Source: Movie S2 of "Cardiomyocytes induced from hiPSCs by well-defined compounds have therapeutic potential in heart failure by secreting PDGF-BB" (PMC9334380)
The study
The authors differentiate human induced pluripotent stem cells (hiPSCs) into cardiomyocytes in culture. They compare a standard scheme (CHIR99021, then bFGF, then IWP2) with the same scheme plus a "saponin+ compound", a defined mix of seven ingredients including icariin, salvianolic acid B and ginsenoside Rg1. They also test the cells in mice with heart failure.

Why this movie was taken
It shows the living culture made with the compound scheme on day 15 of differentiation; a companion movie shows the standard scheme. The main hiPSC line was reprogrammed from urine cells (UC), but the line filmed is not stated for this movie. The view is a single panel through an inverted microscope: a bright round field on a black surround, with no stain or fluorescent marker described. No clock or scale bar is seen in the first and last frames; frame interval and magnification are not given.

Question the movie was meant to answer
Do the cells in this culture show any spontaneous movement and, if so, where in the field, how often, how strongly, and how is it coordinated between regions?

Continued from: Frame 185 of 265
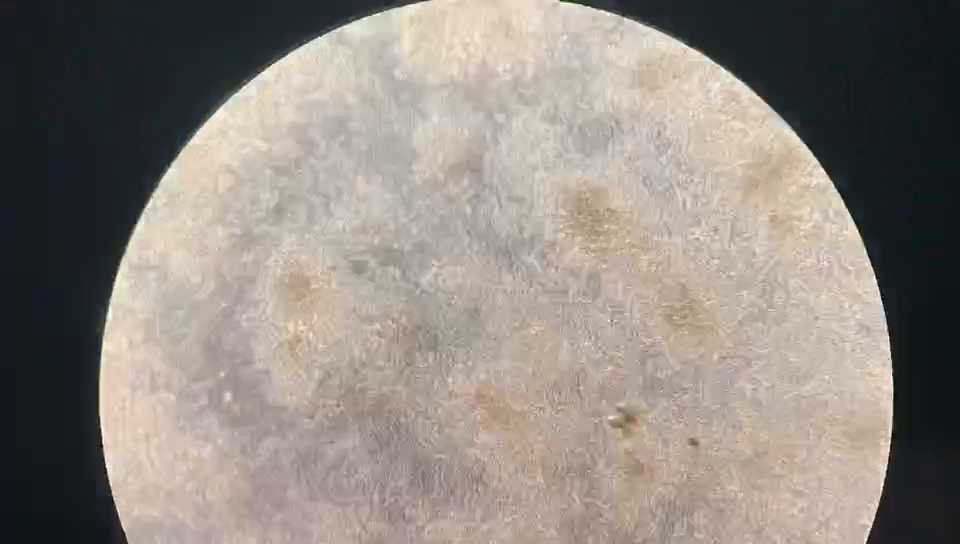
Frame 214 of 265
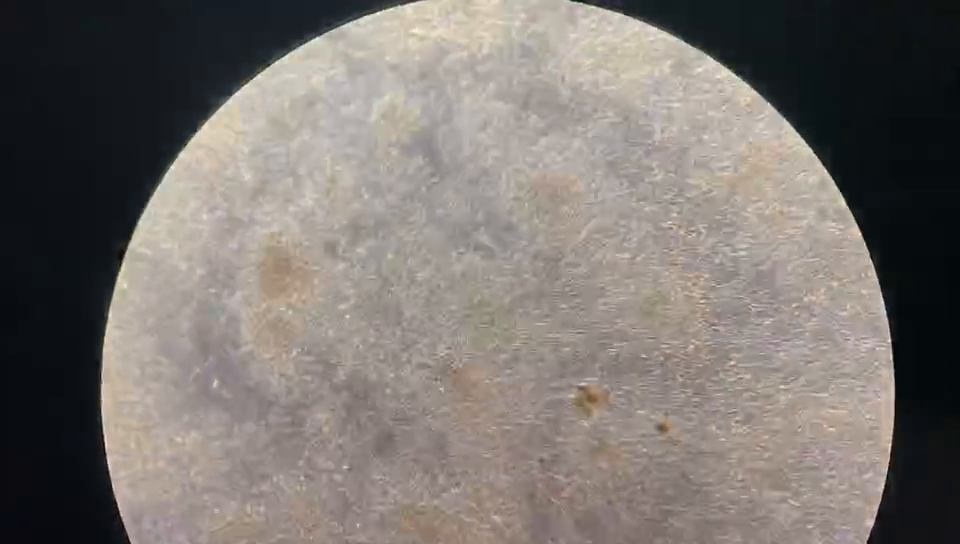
The sheet completes its tenth return and tenth outward stroke and is late in the next return, so spontaneous contraction keeps its rhythm and reach. The dark clump is near its extremes at frames 185, 196 and 206, and about 85% of the way back by 214, again roughly 21 frames per cycle.

By frame 195 the tissue between the left-hand and lower mounds has shortened by about a tenth. Above, the gap between the upper-right mound and clump first widens, shortens by nearly a fifth from frame 190 to 199, then widens again by 209. The lower-left cardiomyocytes probably still lead, with upper ones contracting later.

Mound contrast shows the same offset: the left-hand and lower mounds darken by frame 195, the upper-right one by 199, and at 214 the left-hand mound is already darkening while the upper-right is at its palest. Each mound is thus darkest around the time its own tissue is most shortened, which points to local thickening or tissue moving through focus; tilt remains possible, but camera exposure alone would not stagger the mounds.

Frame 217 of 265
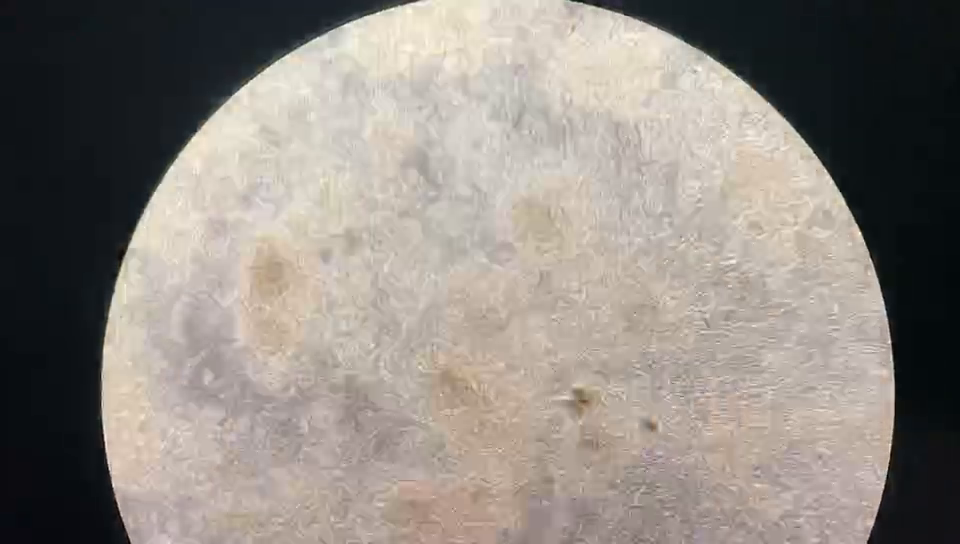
The sheet enters the last part of its eleventh return, when upper-region cardiomyocytes probably contract as the lower-left cells finish their pull. The dark clump and its small companion reach the end of their swing toward the left-hand mound. The upper-right mound moves down toward the clump, shortening the tissue between them by nearly a tenth, most clearly from frame 215 to 217, while the gap between the left-hand and lower mounds has stopped shortening and begins to widen. This contrast cannot come from rigid dish sway. It comes about 21 frames after the equivalent shortening in the previous cycle, so the regional lag remains locked to the shared rhythm, though elastic recoil of the stretched tissue may add to active force.

The left-hand, lower and upper-right mounds all deepen here, and the whole field brightens at the same time. The brightening is much smaller than the gain in mound contrast, so exposure can explain only part of it. Thickening of the shortening tissue, or its movement through focus, probably accounts for most.

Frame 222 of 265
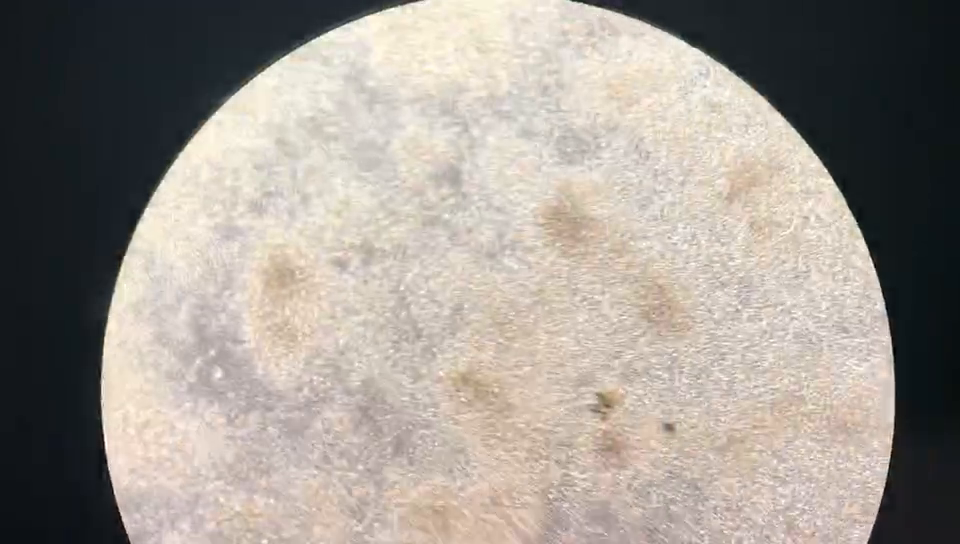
The sheet ends its eleventh return and starts an eleventh outward stroke. The dark clump reverses at about frame 217, some 21 frames after its previous inner turn, so the rhythm holds with no skipped beat.

The stroke begins regionally. The clump, lower mound and upper-right mound move outward until about frame 220 while the left-hand mound barely moves; then all swing out faster together, the left-hand mound covering a little over half the distance of the others. The tissue between the left-hand and lower mounds lengthens by about 6%, and that between the left-hand and upper-right mounds by about 5%. The upper gap between the upper-right mound and clump, which shortened at the end of the return, stays short. Lower-left cardiomyocytes are therefore probably relaxing as calcium is cleared, while upper cells hold their tension; passive recoil or a pull from the still-contracted tissue could produce the same start.

The upper-right mound and the mound above the clump grow darker and more distinct as the tissue around them stays compacted, as at this point of earlier cycles. Sharper texture adds to this, but thickening of the contracted tissue is the likelier main cause.

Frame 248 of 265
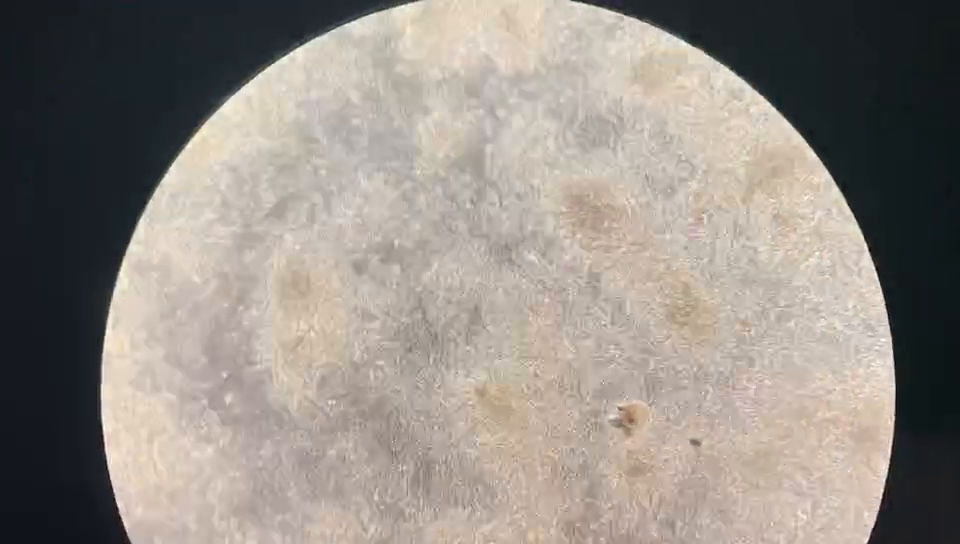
The sheet completes its eleventh outward stroke and the following return and is at the far end of a twelfth stroke, so spontaneous contraction persists without a skipped beat or loss of reach. The dark clump is near its outer extreme at frames 227 and 248, about 21 frames apart, the same pace as before.

The regional order repeats. By frame 231 the lower mound is already swinging back toward the left-hand mound, and the tissue between them is nearly a tenth shorter by 235. The tissue between the upper-right mound and clump meanwhile stretches until about 231, shortens by almost a fifth by 239, then lengthens again by 248. Lower-left cardiomyocytes therefore probably still pull first, with upper cells contracting or recoiling later.

The left-hand mound is darkest around 235 to 244 and the upper-right one by about 244. Over the movie so far each mound darkens once per beat, in the order in which its tissue shortens, while the brightness of the whole field does not follow the beat. Local thickening, or movement through focus, is therefore the best reading.

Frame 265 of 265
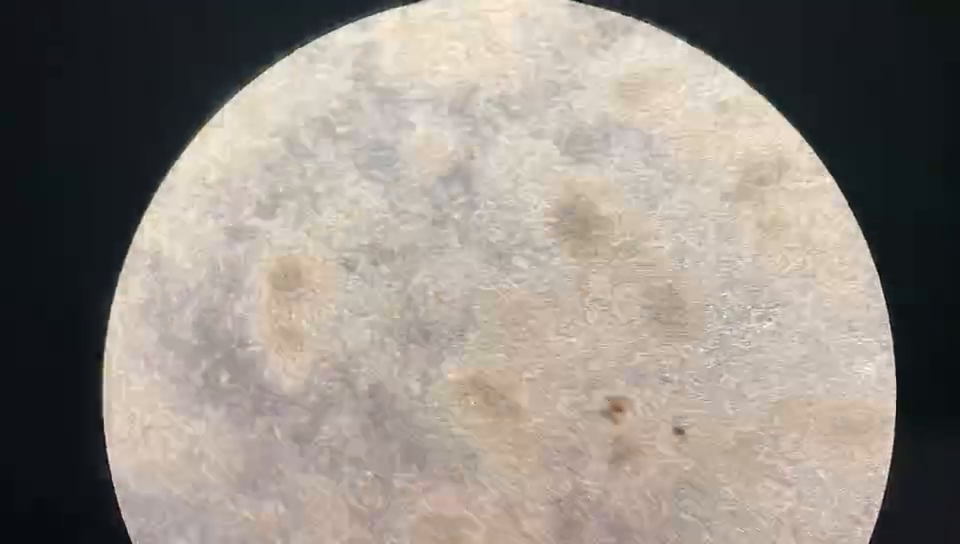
The sheet completes its thirteenth return and is well into a thirteenth outward stroke as the movie ends, so its spontaneous rhythm lasted throughout without a skipped beat or loss of reach. The dark clump turns near frames 257 to 259, again about 21 frames after its previous inner turn, and travels roughly 1.6 times as far as the left-hand mound.

The regional order holds to the end. Tissue between the left-hand and lower mounds shortens by about a tenth by frames 254 to 257, then lengthens; tissue between the upper-right mound and clump first widens, then shortens by almost a fifth from frame 251 to 262. Lower-left cardiomyocytes therefore probably pull first and upper ones follow, sharing one pacemaking rhythm, with elastic recoil contributing.

Strokes and returns each last 10 to 11 frames with no sustained rest, unlike the twitch and longer pause common in slowly beating hiPSC-cardiomyocyte cultures. Relaxation may fill the cycle at this rate, or a wave may always be passing somewhere; in tissue rings, circling waves also beat without long rests [PMC7070090]. The authors count around 90 contractions per minute, which 21-frame cycles would match at about 30 frames per second. Force remains unmeasured.

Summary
The confluent hiPSC-derived sheet moves rhythmically without visible stimulation. In such cultures, pacemaking currents and calcium cycling trigger actin-myosin contraction, gap junctions spread excitation, and adhesions transmit force.

The sheet makes nearly thirteen out-and-back cycles over 265 frames, with no skipped beat, slowing or loss of reach. Outward extremes fall near frames 19, 40, 60, 81, 102, 123, 144, 164, 185, 206, 227 and 248, a steady cycle of about 20.8 frames. Frame 1 is close to the far-out posture, so it is not a rest position.

During each return the tissue between the left-hand and lower mounds shortens by about a tenth. Tissue between the upper-right mound and clump first stretches, then shortens by nearly a fifth, reaching its shortest about five frames (a quarter cycle) later. Each mound also darkens once per beat in this order, while whole-field brightness does not follow the beat, which fits local thickening or movement through focus. Lower-left cardiomyocytes probably pull first and upper ones follow, with elastic recoil contributing.

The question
Largely answered. The movie shows repeated movement throughout the visible sheet, best explained by spontaneous contraction. It recurs every 20 to 21 frames; the authors count around 90 contractions per minute, which would match at about 30 frames per second. The clump travels about 6 to 7% of the field's width, about 1.6 times as far as the left-hand mound. Local area changes by roughly 6 to 14% either side of its mean, but force is unknown.

Regions share one rhythm but not one moment. Greatest shortening passes from the left-hand and lower-left tissue, through the lower mound and clump, to the upper-right mound and then the tissue farther right, within about five frames, in both halves of the movie. This supports a wave of contraction. Changing distances between mounds, while the field edge stays fixed, rule out dish sway alone, though sway may add to the shared displacement. Actively contracting cells cannot be separated from passively pulled ones, so the authors' statement that almost all cells beat actively is not settled here.

The companion culture, made with the standard scheme, cycles every 66 frames or so, about three times slower if both were filmed at the same frame rate; the authors count 30 per minute there. It shows a sharp stroke, a smaller opposite one and slow phases between, and its tissue moves as far or farther in many places. The pair therefore supports a faster rhythm, but displacement does not show stronger contraction. One field per scheme cannot establish a compound effect.

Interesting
First, shortening crosses the field in a fixed order with a lag of about a quarter cycle. This could mean slow conduction, differing fibre orientation or passive stretch. I am confident of the sequence but unsure of its cause; in other sheets, contraction order did not always follow excitation order [PMC7511828]. Voltage or calcium mapping, with and without blebbistatin, would separate electrical delay from mechanical pull.

Second, outward and return strokes last equally long, with no sustained rest. Relaxation may simply fill a fast cycle, or a wave may be circulating: in hiPSC-cardiomyocyte rings, re-entrant waves beat faster, without long rests, and travel at only about 2 cm/s [PMC7070090]. No rotation centre is visible here, so re-entry is a guess. Mapping the whole dish would show a focus or a circuit, and a brief pacing burst might stop a circuit but should only reset a pacemaker.

Third, the left-hand mound moves less than the clump in every cycle, and its tissue changes area about half as much as that near the clump and upper-right mound. It may be stiffer, better anchored or poor in cardiomyocytes. I am sure of the difference but not of its cause. Traction force microscopy, local stiffness measurement and later cardiac troponin T and vimentin staining of the same field could distinguish these.

